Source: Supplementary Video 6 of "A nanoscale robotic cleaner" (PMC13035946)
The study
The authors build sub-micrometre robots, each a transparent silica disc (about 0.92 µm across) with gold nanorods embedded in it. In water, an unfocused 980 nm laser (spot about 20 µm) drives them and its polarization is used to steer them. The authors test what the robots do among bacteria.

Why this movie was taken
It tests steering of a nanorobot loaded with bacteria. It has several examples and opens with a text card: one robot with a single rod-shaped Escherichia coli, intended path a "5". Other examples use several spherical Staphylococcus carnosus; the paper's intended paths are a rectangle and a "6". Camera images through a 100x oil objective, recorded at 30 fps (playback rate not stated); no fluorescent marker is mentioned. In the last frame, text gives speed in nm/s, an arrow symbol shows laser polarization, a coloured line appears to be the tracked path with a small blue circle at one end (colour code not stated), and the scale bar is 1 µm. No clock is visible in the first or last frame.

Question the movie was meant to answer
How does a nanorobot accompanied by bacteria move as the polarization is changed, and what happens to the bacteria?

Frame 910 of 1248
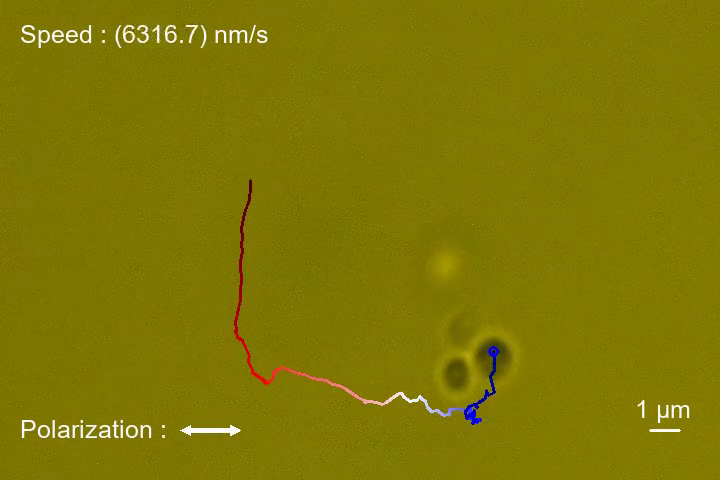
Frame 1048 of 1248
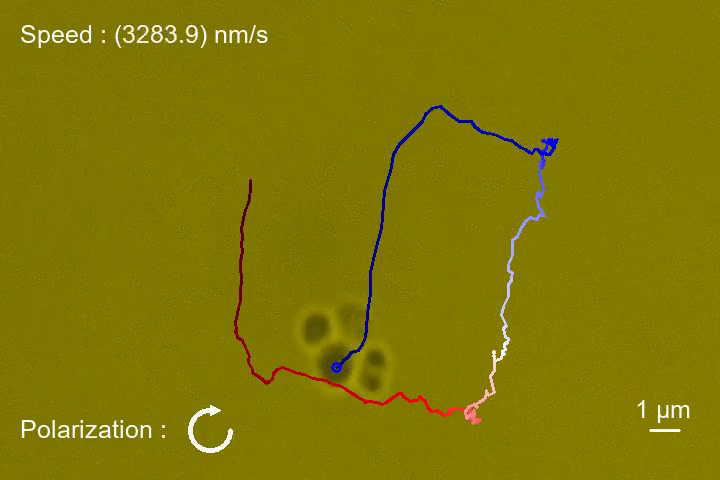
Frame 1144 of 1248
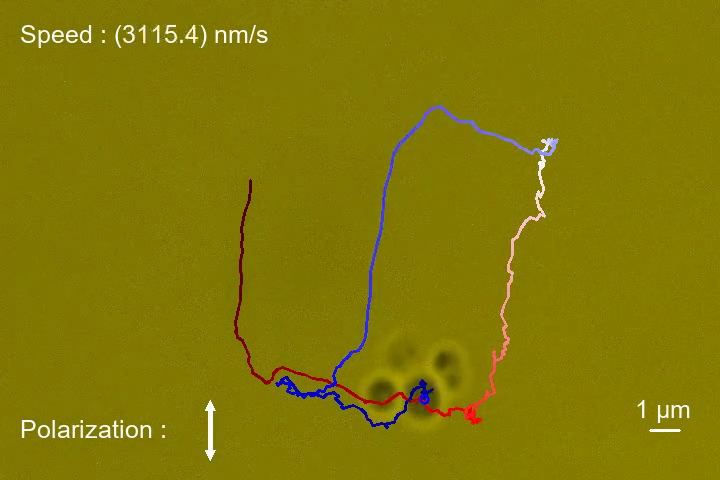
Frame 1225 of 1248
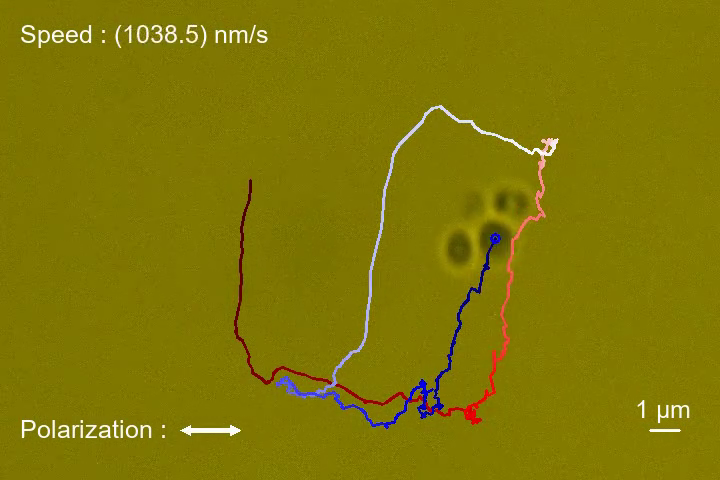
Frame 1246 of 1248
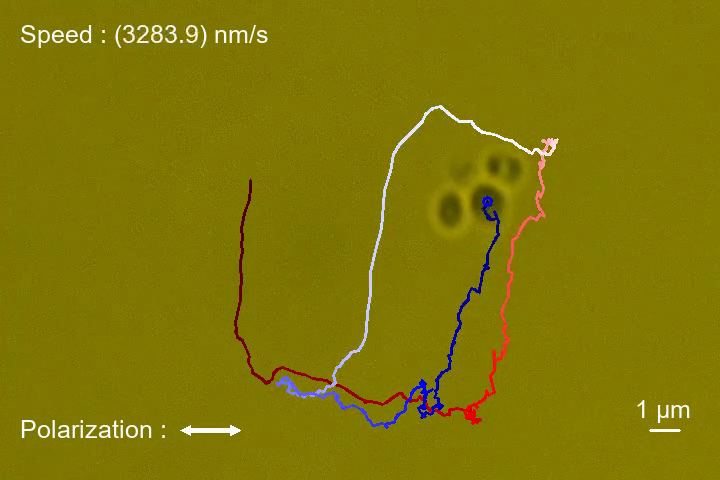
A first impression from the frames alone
A free bacterial pair is swept ahead of the robot from about 2 µm away, then ends up on its flank. Seen: at 1032 the pair is roughly 2 µm ahead of the robot and already displaced along its heading relative to 997. By 1048 it has moved about 2.5 µm further while the robot moved nearly 5 µm, and it sits on the robot's side. Established: a particle dragged by an outside force drives a long-range flow, whereas force-free swimmers stir the fluid over a shorter range. Inference: light pushes robot plus cargo as a forced body whose bow flow moves cells before trapping acts. Pickup would then depend on the robot overtaking the cell along its heading, not on attraction from afar. A brief bulk flow or stage movement carrying both is the main rival: between 1032 and 1048 the robot gains on the pair at only about 4 µm/s, close to its ordinary pace.

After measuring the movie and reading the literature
Fast nanorobot pushes a bacterial pair before capture
In the one head-on approach filmed, a loose pair of bacteria about 3 µm in front of a fast light-driven nanorobot moved forward at 50-75% of the robot's speed before being overtaken and held at its side, as flow ahead of a pushed body would predict, although a brief stage movement is not excluded.

Two tests that would settle the cause could not be made: there are no distant tracers or stage record in this movie, and only one head-on approach exists, so dependence on speed is unknown. What follows concerns one robot and one pair.

A nanorobot already carrying two cocci turns downward at frame 1027 of the "6" example and makes the fastest sustained run of that clip, 12-22 µm/s for 0.4 s. A loose two-lobed body, probably a pair of Staphylococcus carnosus, lies about 3.5 µm away in its path. The pair moves about 4 µm in the robot's direction, is overtaken, and ends 1.2-1.3 µm from the robot's centre on its flank. Its largest earlier 0.4 s move in that direction was 1.1 µm, and its steps showed no clear link to the robot's. The sweep is real motion in the image. The suggested earlier forward displacement is not: at 1027 the pair was back at its 997 position.

The pair moves away from the robot, so attraction did not cause this phase. Viscous flow ahead of a forced body would: with no fitted amplitude, a calculation near a wall predicts pair-to-robot speed ratios rising from about 0.3 to 0.6, against observed 0.67±0.18, 0.50±0.11, 0.52±0.10 and 0.74±0.15. Three steps agree; the first is about two standard deviations high. On an earlier sideways pass at 2.5-4 µm the robot climbed 6.3 µm and the pair showed no net movement; the model was not run for that geometry.

The serious rival is a stage nudge or short bulk flow. The sample sits on a piezo stage, the authors shift it in the cleaner experiment, and the run is faster than their own estimate for a loaded robot. Trapped cargo offers an internal gauge, swinging rearward as the robot moves through water. Calibrated on two other legs, it disfavours a pure common shift about 11:1, but a partial shift fits nearly as well as none. I put hydrodynamic pushing at 60% and a full or partial common shift at 30%.

The paper plots this segment in Fig. 4h and shows the captured pair; no passage found comments on either. Its drag analysis concerns trapped cells. The physics is textbook, so what is left is one measured case. The reader's rule that pickup depends on overtaking, not attraction, is not established: attraction probably retains the pair, and three other movies gave no usable event. Beads and logged stage position during fast approaches would decide it.

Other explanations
1) Stage nudge or brief bulk flow carrying everything at about 9-11 µm/s while the robot adds its usual 4-10 µm/s (about 30%, including a partial shift on top of the push). For: the sample is on a piezo stage; the authors shift the stage when a robot nears the laser-spot edge, though said for the cleaner experiment; the robot was at the top of its path; this is the fastest sustained leg of the clip; a roughly constant 0.8-1.2 µm per step fits the pair as well, including the first step; the run exceeds the Fig. S10 estimate. Against: cargo swing (about 11:1 against a pure shift); motion perpendicular to the displayed polarization, beginning with the switch to linear light at 1027. The background test was uninformative: it recovers injected blobs only at 2 or more grey levels.

2) Brownian excursion (<2%): 4 µm in 0.4 s against an earlier maximum of 1.1 µm.

3) Thermophoretic attraction as the mover (excluded for this phase by direction): it points toward the robot, the pair moves away. It plausibly holds the pair at 1.2-1.3 µm afterwards; untested.

4) Thermal convection (unlikely): simulated at nm/s in Fig. 4c.

5) Light scattered by the motor (unlikely): thrust is photon recoil, so net scattered momentum goes backwards. Inference only.

6) Pair swimming (unlikely): round paired cells consistent with S. carnosus, a non-motile coccus (established knowledge; identity not marked in the movie).

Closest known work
PMC13035946 (source, opened): nearest. Same event filmed and its track plotted; treats drag on trapped cargo only. Left as new: one measured case of a free pair pushed forward before capture.
PMC11910605 (opened at passages; the related plasmonic microrobot for nanodiamonds): same kind of forced light-driven disc; notes that drag at speed can detach cargo; no forward sweeping seen in the passages read.
PMC6422982 (opened at passages; bacteria meeting a sinking, force-driven sphere, simulation): same idea of a forced body whose flow affects capture; differs in scale, motile cells and no experiment.
PMC10444761 and PMC3896385 (abstracts only): hydrodynamic correlations between neighbouring passive colloids.
Stokeslet and Blake flow around a forced particle, and entrainment of tracers by driven bodies, are textbook physics (established knowledge). Searches: checks.

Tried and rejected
Automatic pair tracking failed after 1030, jumping to the cargo, so positions were read from images. The darkness-based robot track jumped to cargo at 1033-1042 and was replaced by the marker ring. The automatic cargo track jumped cells at 1036 and was corrected by hand, so the cargo gauge depends partly on hand-read positions. Two 17-19 µm/s steps near 1135-1150 look like marker-tracking errors and were not used. The background-shift test found nothing and is blind below 2 grey levels. Step correlation before the run showed no clear coupling; a weak lateral coupling could be hidden by Brownian noise. Repeats in Videos 5, 7 and 8 were not resolvable.

